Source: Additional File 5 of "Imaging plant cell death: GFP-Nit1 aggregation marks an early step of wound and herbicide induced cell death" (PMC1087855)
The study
The authors use live confocal imaging of GFP-tagged markers in Arabidopsis thaliana seedlings to follow what happens inside cells after mechanical wounding or herbicide treatment. Different lines mark different parts of the cell, such as the nucleus or the endoplasmic reticulum (ER).

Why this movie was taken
It follows the ER in a petiole epidermal cell close to a wound. The plant is the Q4 line, which carries GFP fused to a novel protein with a predicted C-terminal transmembrane region and marks ER membrane; the bright signal in this greyscale, single-panel movie is taken to be that GFP. In general, seedlings were mounted in agarose and cut with a razor blade or sharp forceps, and imaging began about 45–60 s later, after alignment. Each frame is a brightest-point projection of a confocal Z-series, collected every 2 min after wounding. No clock or scale bar is visible in the frames supplied; the exact delay from wounding to the first frame is not stated for this movie.

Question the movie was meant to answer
Does the ER network of a cell near a wound change over time after wounding, and if so how and when?

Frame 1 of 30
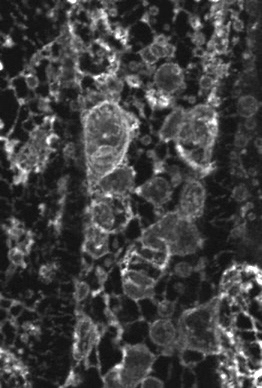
The system is the endoplasmic reticulum of petiole epidermal cells, outlined by the Q4 GFP fusion in its membrane. In healthy plant cells of this kind, a large vacuole presses the cytoplasm into a thin layer under the wall. There the ER forms a continuous net of narrow tubules joined at three-way junctions, interspersed with flat cisternae and constantly remodelled by actin and myosin. Unwounded hypocotyl cells of this line, from the same study, show such a net plus bright spindle-shaped bodies, probably ER bodies. The cut abruptly changes pressure, ions and signals around surviving neighbours, and the movie asks whether their ER loses its architecture and whether it can rebuild it.

The ER already looks severely disorganised. In the long central cell, membrane bounds many rounded or angular bodies, from small vesicle-like rings to large compartments, some apparently nested, though a projection can also stack separate depths. Their filled faces suggest sheets or swollen cisternae rather than fine tubules. Some continuity survives: strands link bodies in the lower part of the cell, and open polygonal meshwork persists in neighbouring areas, so the damage is uneven. No pre-wound frame of this cell is available, but the state probably reflects rapid ER breakdown in the interval before imaging. One still frame cannot show whether the cell is dying or recovering.

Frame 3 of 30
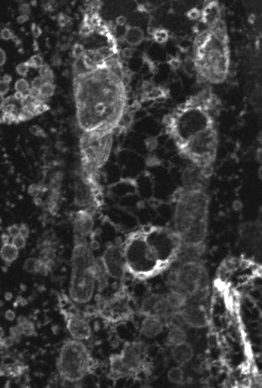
The ER is still reorganising over these four minutes, and the damage is not simply fragmentation. In the central cell, many membrane bodies leave the middle, where delicate polygonal strands now span dark gaps, while larger sheet-like compartments line the flanks. The thin strands could be early tubule regrowth or surviving cortical net uncovered as the bodies moved; two time points after the start cannot separate these. The big upper compartment persists but changes outline and internal content, so these membranes remain deformable. ER also gathers as bright rims around round dark, ER-free spaces, one lower down and one on the upper flank; vacuole lobes, plastids or a nucleus could lie inside.

Neighbours respond differently. On one side, the open meshwork seen earlier gives way by the second time point to clustered round vesicles and a sharply edged mass. This suggests tubule breakdown and retraction, although the tight clusters of similar-sized rings could also be rounded ER bodies: in herbicide-treated cells of this line, spindle-shaped bodies become just such rings. On the other side, the net condenses into a thick strand, probably ER bundled along cytoskeleton, though this is a guess. Fusion and swelling may both contribute.

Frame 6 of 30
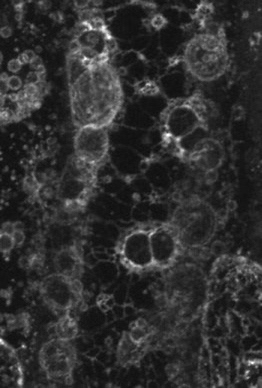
The ER is beginning to rebuild its net, at different rates in different cells. In the neighbour where membrane had condensed into a thick strand, that strand breaks up mostly within the first two minutes and the cell fills with fine meshwork, so the bundling was reversible. Probably stored membrane is redeployed as tubules pulled out along actin and joined by fusion, though neither is labelled.

In the central cell, delicate polygons now also span lower areas previously crowded with vesicles and sheets. This spread favours tubule regrowth over mere uncovering of old net, though bodies are still moving. Large compartments persist, but several angular or elongated ones become round, as would swollen, tension-bearing membranes freed from tethers. The paired ER-free spaces lose a small internal ring and meet at a straight partition, like two pressed, fluid-filled compartments; their identity remains uncertain.

The vesicle-filled neighbour on the other side shows no renewed net, so it may be too damaged to recover.

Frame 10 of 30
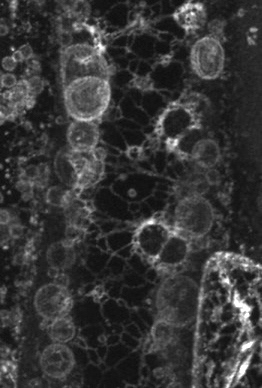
The central cell is now clearly rebuilding its cortical ER: over these eight minutes the sparse polygons become a more continuous net through its middle, most obviously in the last four. Tubules meet at three-way junctions, and several fan out from the reticulated rim of the paired ER-free spaces and from membrane along the flanks. These deposits probably feed the growing net, with actin-myosin pulling tubules out and fusion joining them. Meanwhile the large upper compartment shrinks by about a fifth in length and rounds, exposing a paler compartment that it had overlapped, and an angular lower body rounds, then is lost from its place. This fits membrane returning to tubules, although fusion, volume loss or movement in depth could also explain it. The paired spaces tilt and become notched at their partition, but stay separate.

In the meshwork-bearing neighbour, thick ER strands return within two minutes, peak and thin again. Repeated bundling of this kind probably reflects vigorous streaming rather than a single collapse and recovery; streaming ER in other plant cells forms long, densely grouped strands [PMC7094074]. The vesiculated neighbour still forms no net.

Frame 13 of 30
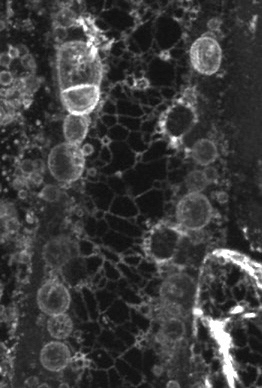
The central cell's cortical ER is becoming a joined-up net: over these six minutes three-way-junction polygons fill in beside the upper compartments and across the middle, so long gaps are now subdivided. Between time points the polygons rearrange rather than simply add up, as expected if tubules are being pulled, slid and fused, probably by actin-myosin.

The rounded bodies meanwhile simplify. The formerly large upper compartment keeps getting smaller and flattens steadily against the paler compartment it had overlapped, until it sits beneath it as a cap and the two share one sharp, bright partition, like two pressed, tension-bearing compartments; they have not fused. Just below, a composite of overlapping bodies resolves into one sphere, by fusion or separation in depth. Of the paired ER-free spaces, one keeps its reticulated rim while its partner's outline fades, perhaps as ER leaves it for the net.

The meshwork-bearing neighbour bundles again, thins, then gathers a much thicker strand by the last time point, supporting recurrent streaming. The vesiculated neighbour still rebuilds nothing.

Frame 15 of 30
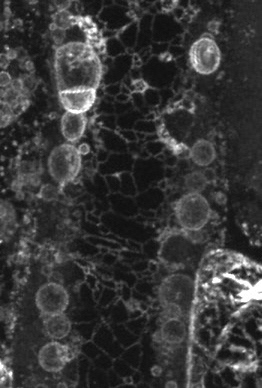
The central cell is now remodelling a net that already spans it. Across the middle, polygons are redrawn at each time point, and lower down tubules gather into a small tangle by two minutes, then lie as nearly parallel, elongated strands. This suggests renewed pulling and sliding, probably by actin-myosin.

ER at the dark, ER-free spaces is being redistributed too. The upper space's rim, closed at first, opens mainly in the last two minutes, with membrane left along one side. The rim of the lower one thins as that space shifts toward the flank. Membrane could be passing into the net, be carried off by streaming, or simply be regrouping; the marker does not separate these. On the opposite flank a faint sphere is hidden at the last time point beneath irregular, overlying ER, too briefly to say that it was absorbed, while most spheres plainly persist. The partition between the two upper compartments flattens from curved to straight, suggesting more equal pressure on its two sides, still without fusion.

The meshwork-bearing neighbour disperses its thick strand within two minutes, then bundles ER elsewhere, strengthening the streaming reading. The vesiculated neighbour still forms no net.

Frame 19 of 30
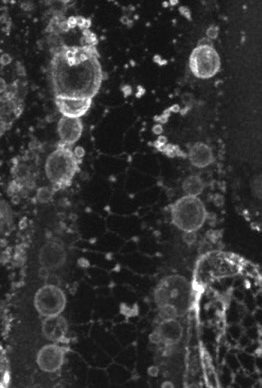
The central cell's rebuilt ER net is now failing, so its recovery was transient. The net still spans the cell two minutes in. By four minutes, the reticulated rim of the upper ER-free space is breaking into a chain of round vesicles, largely in place. Tubules then thin and grow sparse while membrane gathers into beads, many at junctions, and tubule length across the cell falls by more than a third. By eight minutes the upper net is replaced by isolated vesicles, whereas faint beaded polygons persist below.

The net breaks in place, without bundling or sweeping, while its movement is slowing but not yet stopped. Loss of actin-myosin pulling alone explains this poorly: latrunculin makes plant ER tubules more persistent [PMC5853952], and herbicide-treated cells of this line kept their net after streaming stopped. Failed tubule fusion fits better as a guess, since in animal cells and frog-egg extracts blocking the fusion GTPase atlastin turns the network into vesicles [PMC5021524]. Energy loss, calcium entry or failing membranes before death could lie upstream, but none is measured. Large spheres mostly persist, so they are not simply re-forming from the net.

The meshwork-bearing neighbour keeps redistributing thick strands and retains polygons, so this collapse is specific to some cells and not general signal loss.

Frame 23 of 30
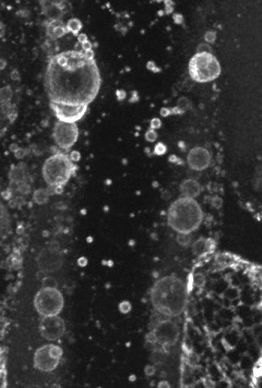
The central cell's ER finishes coming apart into separate vesicles. Its last beaded polygons persist faintly two minutes in, are reduced to scattered fragments by four and are gone by eight. Beads stay close to their former junction positions, so the net seems to break and retract locally rather than being swept away. Only as the last tubules go do the vesicles become nearly fixed, so full arrest accompanies or follows the break-up and does not visibly precede it. Streaming has probably largely stopped here as actin-myosin or its energy supply fails, but a stopped motor need not be what cut the tubules.

Slow membrane remodelling continues without that traffic: an irregular patch low in the cell compacts and becomes a hollow vesicle over eight minutes, while the chain left by the upper ER-free space resolves into fewer, larger rings, probably through fusion. The paler upper compartment rounds and widens slightly, and its straight partition now bulges into the cap below. Other large spheres mostly persist.

The meshwork-bearing neighbour bundles ER into thick strands that change course every two minutes, then opens into broad meshwork by the end. Its active cytoplasm beside the static cell suggests that death or severe failure is confined to individual cells, though viability was not measured.

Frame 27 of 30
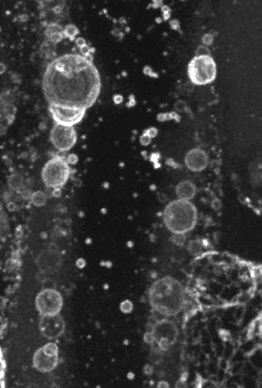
The meshwork-bearing neighbour abruptly changes its ER layout in the last two minutes, probably as part of its streaming. Through the first six it streams vigorously: ER lines its side wall thickly, gathers into a thick strand and then a V-shaped one near the cell end, and disperses again. Then the straight ER lining along the upper side wall breaks up, its edge notches inward, and a curved ER line crosses the cell, setting off a rounded end compartment. A transient cytoplasmic sheet or strand between vacuole lobes fits best, because this cell earlier formed a rounded loop at the same end and then a crossing strand. The protoplast pulling off its wall as turgor falls would look similar, and the fine strands left between notch and wall allow it, but plasmolysis slows ER remodelling in other cells [PMC5853952] and here the meshwork still changes completely between time points. Its ER has not vesiculated.

The central cell regrows no net. Its vesicles stay nearly fixed, apart from small shifts and clustering, supporting lasting loss of streaming rather than a pause.

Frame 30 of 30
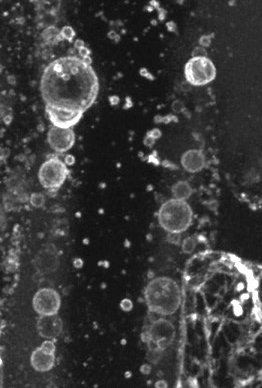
The meshwork-bearing neighbour is still streaming, and its apparent pinch reverses. Within two minutes the curved ER line across the cell is gone and meshwork fills the end again, as expected of a transient cytoplasmic sheet or strand. The ER along the notched side wall returns more slowly: it stays thin and patchy for four minutes while ER gathers into a very thick band along the opposite side, and becomes continuous again only at the last time point. ER has evidently been shifted from one side of the cell to the other. At that last time point the band arcs around the cell end and long strands span the interior. Several dense, rounded masses appear beside the band in those last two minutes, probably carried in by streaming; they could be ER bodies, since this line also labels moving spindle-shaped bodies in unwounded cells, or folded membrane.

The central cell regrows no net: its vesicles and large spheres hold their places with only slight jostling, and the vesiculated neighbour also stays broken down. In this movie, then, ER near the wound starts disrupted, rebuilds temporarily in the central cell, then vesiculates lastingly, while a neighbouring cell keeps a dynamic network.

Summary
The ER is a continuous membrane network. Plant cells maintain it by tubule extension, largely powered by actin-myosin, and by fusion at junctions, against membrane tension and retraction. Times here run from the first frame; the delay after wounding is unknown. At 0 min the central cell's ER was already swollen, sheet-like and vesiculated. Polygons spread from about 4–10 min, becoming a nearly continuous, constantly remodelled cortical net by 18–28 min, while many bodies rounded up and some were lost from view. The net still spanned the cell at 30 min. From about 32 min it beaded and broke, largely in place; by 40 min only faint fragments remained and by 44 min none. Movement slowed as the net broke, and isolated vesicles and large spheres then stayed nearly fixed to 58 min. One neighbour vesiculated early and never visibly rebuilt its net. Another kept meshwork and repeatedly bundled and dispersed thick ER strands throughout. Each cell thus followed its own course, probably reflecting differences in injury, energy supply or membrane-fusion machinery, none of which was measured.

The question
Yes: the ER near this wound changes strongly, in stages. The central cell's ER begins disrupted (frame 1), starts to regrow tubules (frames 3–6), forms a joined net (frames 10–15), then collapses into vesicles (frames 17–22) without recovering (frames 23–30). The movie answers how and when clearly for this cell, but the wider question only partly. It lacks a pre-wound frame, an unwounded control and replicate cells, so initial breakdown and causation by wounding are inferred. Unwounded hypocotyl cells of the same line, from another movie of the study, do show an intact net. Imaging damage could contribute to the late collapse, although the streaming neighbour argues against a uniform effect. Cell death was not tested.

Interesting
1. Large spheres persist through both net regrowth and collapse (frames 15–30), suggesting a membrane pool poorly connected to tubules. Persistence is clear; disconnection is a guess. Photobleaching one sphere or the net would test exchange.

2. The large upper compartment shrinks from about frame 7 and flattens into a cap under a paler compartment it first overlapped; they share a partition without visibly fusing. The partition is straight at frames 15–19. The paler compartment then widens by about a fifth between frames 15 and 30 and bulges into the cap from about frame 21. Water or membrane could be entering one at the other's expense, with fusion blocked. I am fairly sure of the opposite size changes, but not their cause. Volume stacks, osmotic shifts and luminal and vacuolar markers would help.

3. The net beads near its junctions and breaks in place while an adjacent cell streams (frames 17–23). Loss of actin-myosin pulling alone is unlikely to suffice: latrunculin makes plant ER tubules more persistent [PMC5853952], and herbicide-treated cells of this line stopped streaming yet kept their net, while their spindle-shaped bodies rounded into rings. Failed tubule fusion is a better guess, because blocking the fusion GTPase atlastin turns the ER into vesicles in animal cells [PMC5021524]. I am confident about the pattern, not the trigger. Simultaneous calcium, ATP, actin and viability reporters would show which fails first; wounding plants lacking the plant atlastin relative RHD3 would test whether weaker fusion speeds collapse or blocks regrowth.

